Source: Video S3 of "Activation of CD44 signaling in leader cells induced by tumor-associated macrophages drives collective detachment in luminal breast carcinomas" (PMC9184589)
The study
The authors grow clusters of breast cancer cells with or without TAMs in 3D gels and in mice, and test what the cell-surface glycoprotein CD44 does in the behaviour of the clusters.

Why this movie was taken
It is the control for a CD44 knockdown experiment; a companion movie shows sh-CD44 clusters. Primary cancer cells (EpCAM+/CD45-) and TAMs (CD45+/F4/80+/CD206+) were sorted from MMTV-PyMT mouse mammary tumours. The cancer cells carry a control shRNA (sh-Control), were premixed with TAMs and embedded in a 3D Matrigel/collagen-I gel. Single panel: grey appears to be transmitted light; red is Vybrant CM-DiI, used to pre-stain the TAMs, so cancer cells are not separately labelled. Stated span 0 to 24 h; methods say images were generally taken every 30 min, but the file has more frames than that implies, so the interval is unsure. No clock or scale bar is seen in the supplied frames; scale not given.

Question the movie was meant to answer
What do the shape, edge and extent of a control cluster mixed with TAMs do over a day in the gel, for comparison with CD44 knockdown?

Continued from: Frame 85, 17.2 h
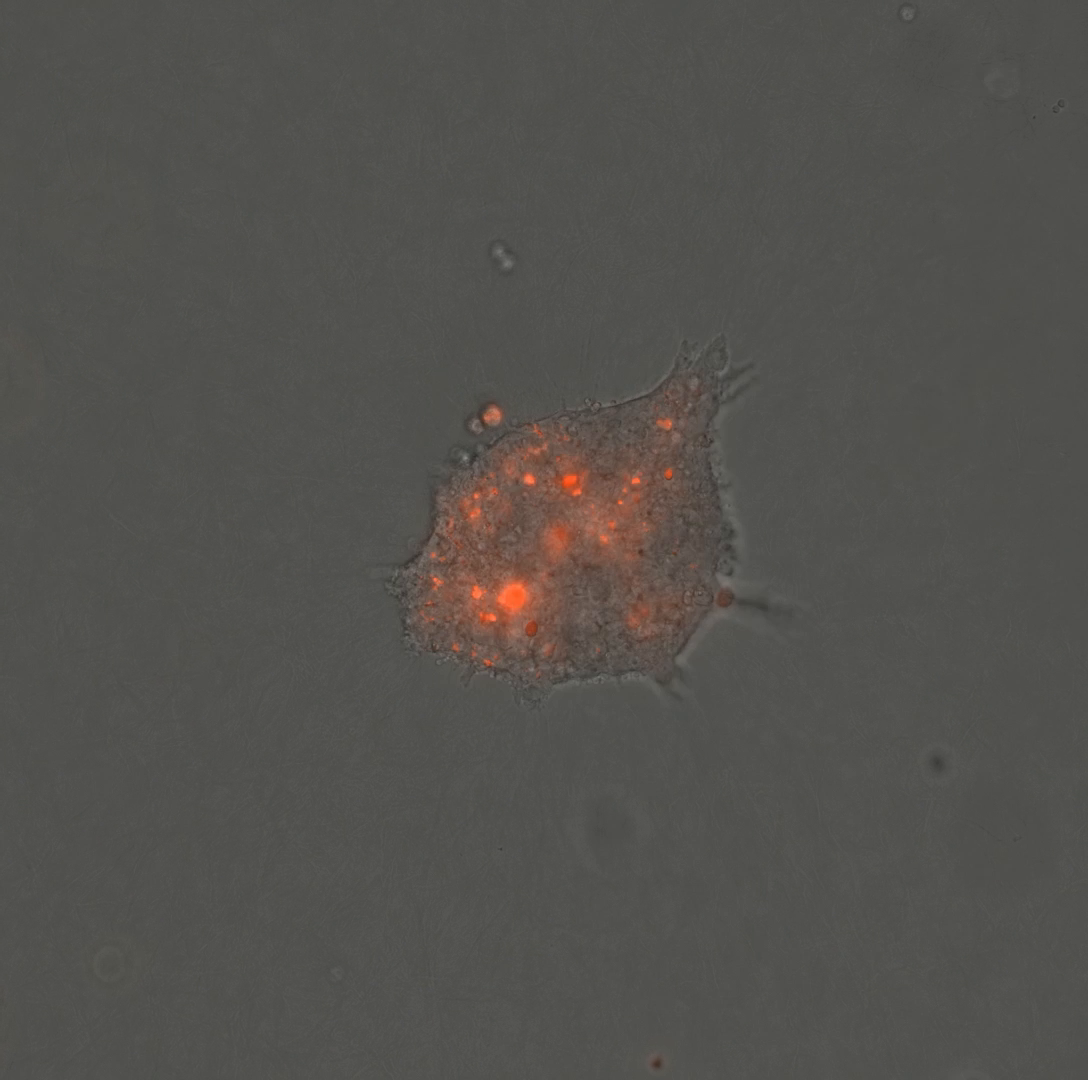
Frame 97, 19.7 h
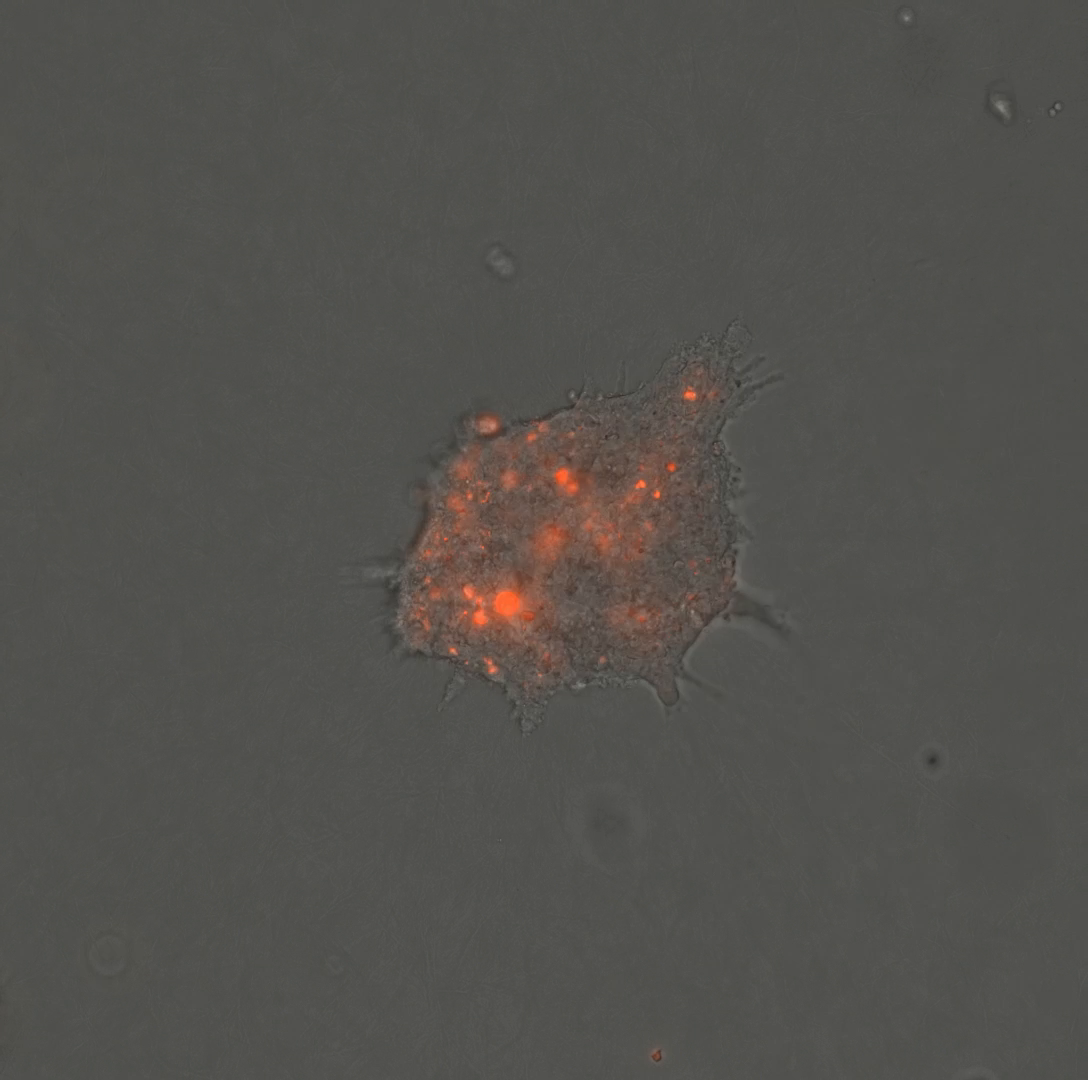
The cluster is invading as a connected group at several sites, with the upper right horn advancing most. The horn lengthens: the lobe at its front stretches to a point at 19.1 h and rounds again by 19.7 h, with fine processes along its side. A focus shift at 19.1 h sharpens these details, but the TAM-associated spot's advance does not depend on it. That spot, already moving along the horn's base, turns outward along its axis from about 18.5 h and now lies well inside. It still trails the tips, so it could be a macrophage crawling along or one carried by cohesive tissue.

The base reactivates: a branched process grows near its left end from about 17.8 h, the neighbouring blunt lobe extends into a broad, fringed one, and the right-hand process thickens into a finger. I was therefore too quick to read the earlier basal shortening as failure; these sites probably cycle until one grips. The left flank's process also lengthens, and fine spikes appear along the taut upper edge.

The labelled body outside now abuts the rim, but entry is not shown. The one at the lower right corner loses its sharp, dark outline at 19.1 h, when focus shifts; a weakly labelled body remains close by, but whether it is the same one is unclear. The process there persists with a broader base.

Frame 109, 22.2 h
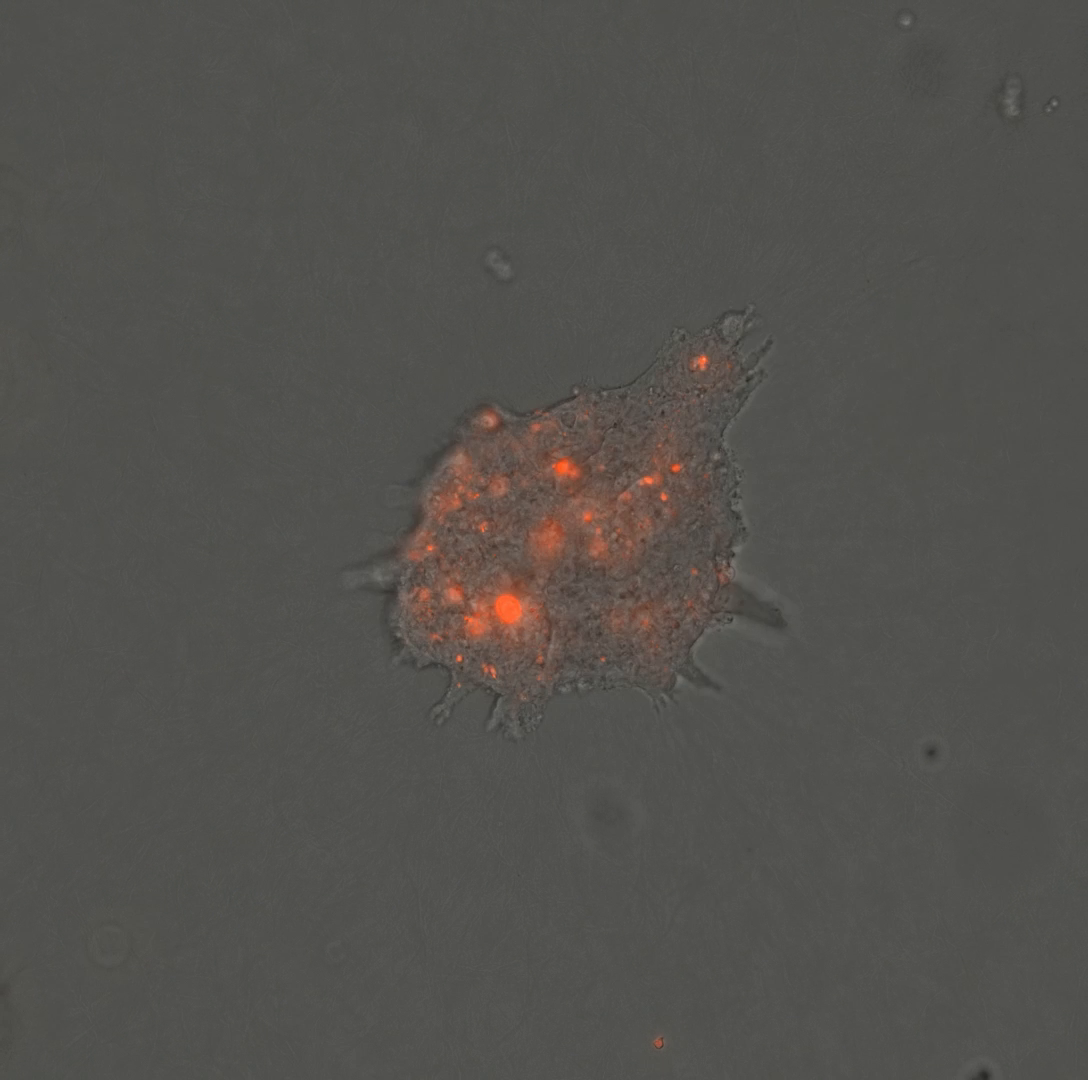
The cluster is advancing its main invasive strand while the lesser sites keep turning over. At the upper right horn, the trailing tissue moves forward faster than the front, filling in behind the rounded lobe that has stayed at the tip throughout. That lobe is therefore probably part of a leading cell, with followers catching up behind it. The TAM-associated spot advances too, more than twice as far as the lobe's front edge, while labelled spots behind the horn barely move. Movement is therefore concentrated in the horn, either because that cell crawls or because the tissue stretches there; it still trails the tips.

At the base, the left process thickens and forks, and its neighbour divides into several stout fingers. The right-hand finger frays from 20.3 h and shortens to fine remnants, but an adjacent out-of-focus process at the same corner persists, so the site keeps a hold while one protrusion fails. The lower right corner's process thickens, and a labelled body comes clearly into view on the rim above it from about 20.3 h.

The cluster's outline now appears to wrap around the labelled body at the opposite shoulder, suggesting incorporation, though overlap in depth is possible. The main mass otherwise stays cohesive, with no clear single-cell escape.

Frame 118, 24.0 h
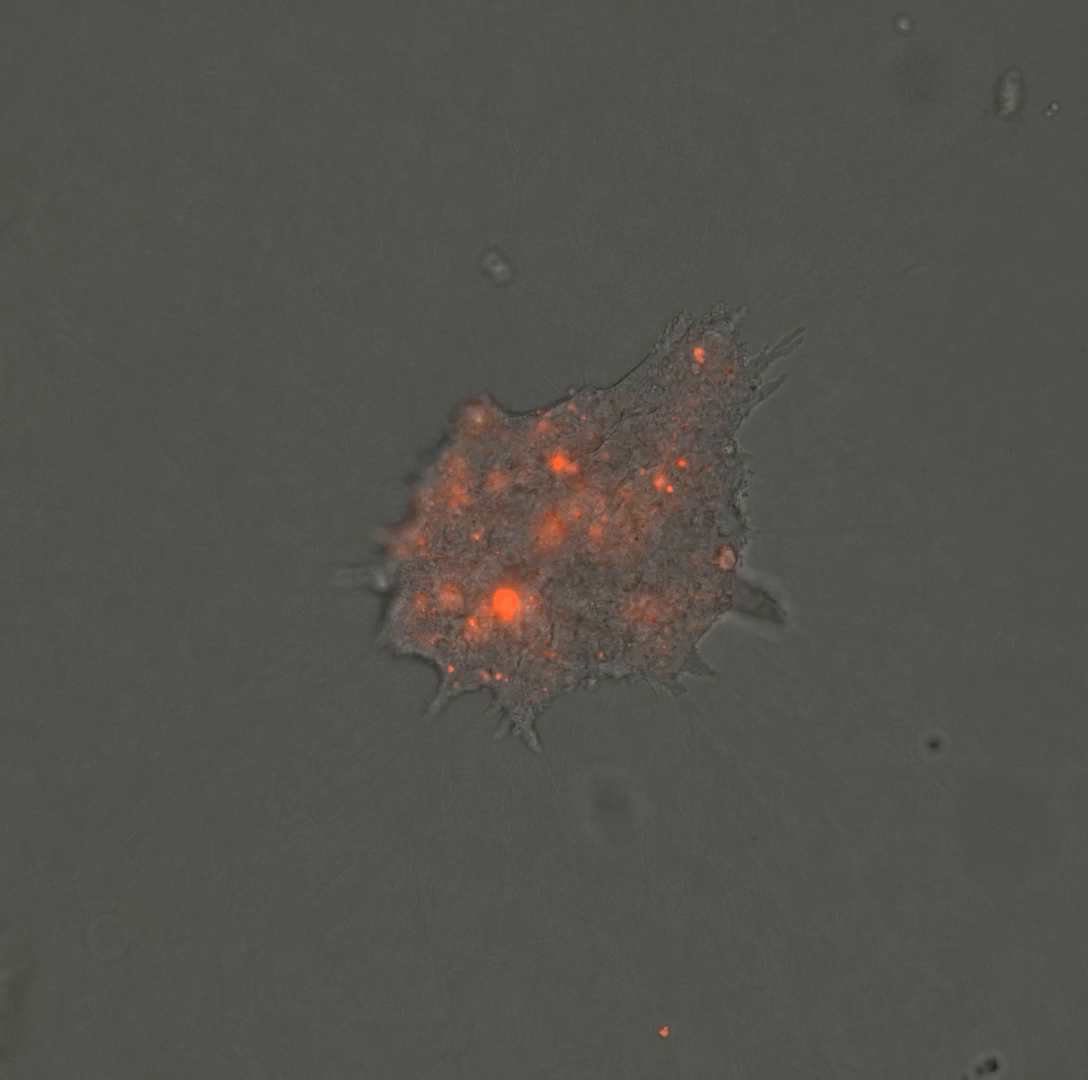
The cluster ends the day widening its main invasive strand rather than lengthening it. The upper right horn becomes broad and blunt as tissue fills in on both sides of the lobe at its tip, whose front holds its place; followers moving up beside a stalled leader would produce this. The side processes on its right edge, present for hours, grow longer from about 22.8 h, perhaps seeking new grip, while the TAM-associated spot almost stops advancing.

At the base, the stout fingers gather into one tapered wedge by 23.4 h, and a few small labelled spots shift toward the basal processes, as if tissue is following there too. The lower left flank bulges outward. The labelled body on the right rim rounds up, brightens and moves a little farther up the edge; it could be the one that lost its outline at 19.1 h. The labelled body at the opposite shoulder loses its outline, through incorporation or defocus.

Over 24 h, this control cluster roughly doubles its projected area, pulls the surrounding gel inward and invades collectively, with no clear single-cell escape. CD44's contribution can only be judged against the knockdown, and that of the TAMs against clusters without them.

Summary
This mixed cluster behaves as one cohesive tissue that consolidates, pulls on its matrix and then invades as a group. Between 0 and 5 h its cells smooth the scalloped, angular rim and absorb a corner lobe, probably through tighter junctions and cortical contraction. The gel's fine texture moves inward from the first hours, before any lasting protrusion. By 24 h it has shifted on every side, by about 17% of the cluster's starting width close by and less farther away, so the cluster exerts sustained traction. The first tapered spike leaves the upper right shoulder between 6 and 7 h. It blunts by 10 h, and forked processes replace it by 11 h. By 14.2 h tissue follows these processes as a wedge, which becomes a long horn by 19.7 h and a broad, blunt strand by 24 h. Smaller processes at the base and flanks extend, retract and re-form, and the edges between them are straight or bowed inward, as expected under tension between adhesive anchors. Leader cells probably grip collagen and pull junction-linked followers, but adhesions and junctions are not labelled and the gel movement gives no calibrated force. The TAM-associated spots stay mostly within the mass, and one moves forward inside the horn behind its tips.

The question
The control cluster changes from a compact, angular aggregate (0 h) to a smooth dome (4.9 h), then to a mass with one invasive strand (14.2 h) and several invasive corners (19.7 and 24 h). Its projected area is unchanged at 1.8 h, then rises steadily: about 7% above the start at 4.9 h, 40% at 14.2 h and 1.8- to 2-fold at 24 h. Most of this is the main mass widening, not only the strand; spreading, flattening and proliferation cannot be separated. Its edge becomes taut and spiked, with no clear single-cell escape. The movie answers the descriptive question clearly for this one cluster, without absolute distances because no scale is given. It holds only 40 distinct images, about 37 min apart if the span is 24 h, so event times are no finer than that. It answers the comparison only partly. The companion sh-CD44 cluster also enlarges, about 1.4-fold by 11–14 h, and grows several spikes, with no single dominant strand evident before it drifts out of focus. In related luminal cells CD44 binds ezrin and supports leader-cell lamellipodia (PMC12206111), but one cluster each cannot assign this difference to CD44; that needs replicates and a check of knockdown, and the TAMs' role needs clusters without them.

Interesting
First, the main strand grows where the earliest spike appeared, although that spike did not last. Earlier probing may have aligned or loosened the collagen there, or a persistent leader cell may remain. I am confident of the shared site, not the cause. Collagen reflection imaging and laser ablation of the tips could test it.

Second, a TAM-associated spot travels within the horn from about 14 to 22 h while spots behind it barely move. The TAM may crawl along the strand or be carried. I am fairly sure of the movement and unsure of the mechanism; CM-DiI can also pass to other cells and stay in dead ones (PMC10353338). Separate genetic reporters for both cell types, tracked in 3D, would distinguish these.

Third, the intense, irregular labelled patch at lower left becomes a large, round body by 14.2 h and stays nearly fixed to 24 h. It could be clustered TAMs, a dye-filled dead cell mass or label in a cavity. Confidence in its identity is low; confocal imaging with F4/80, viability and nuclear stains would tell.

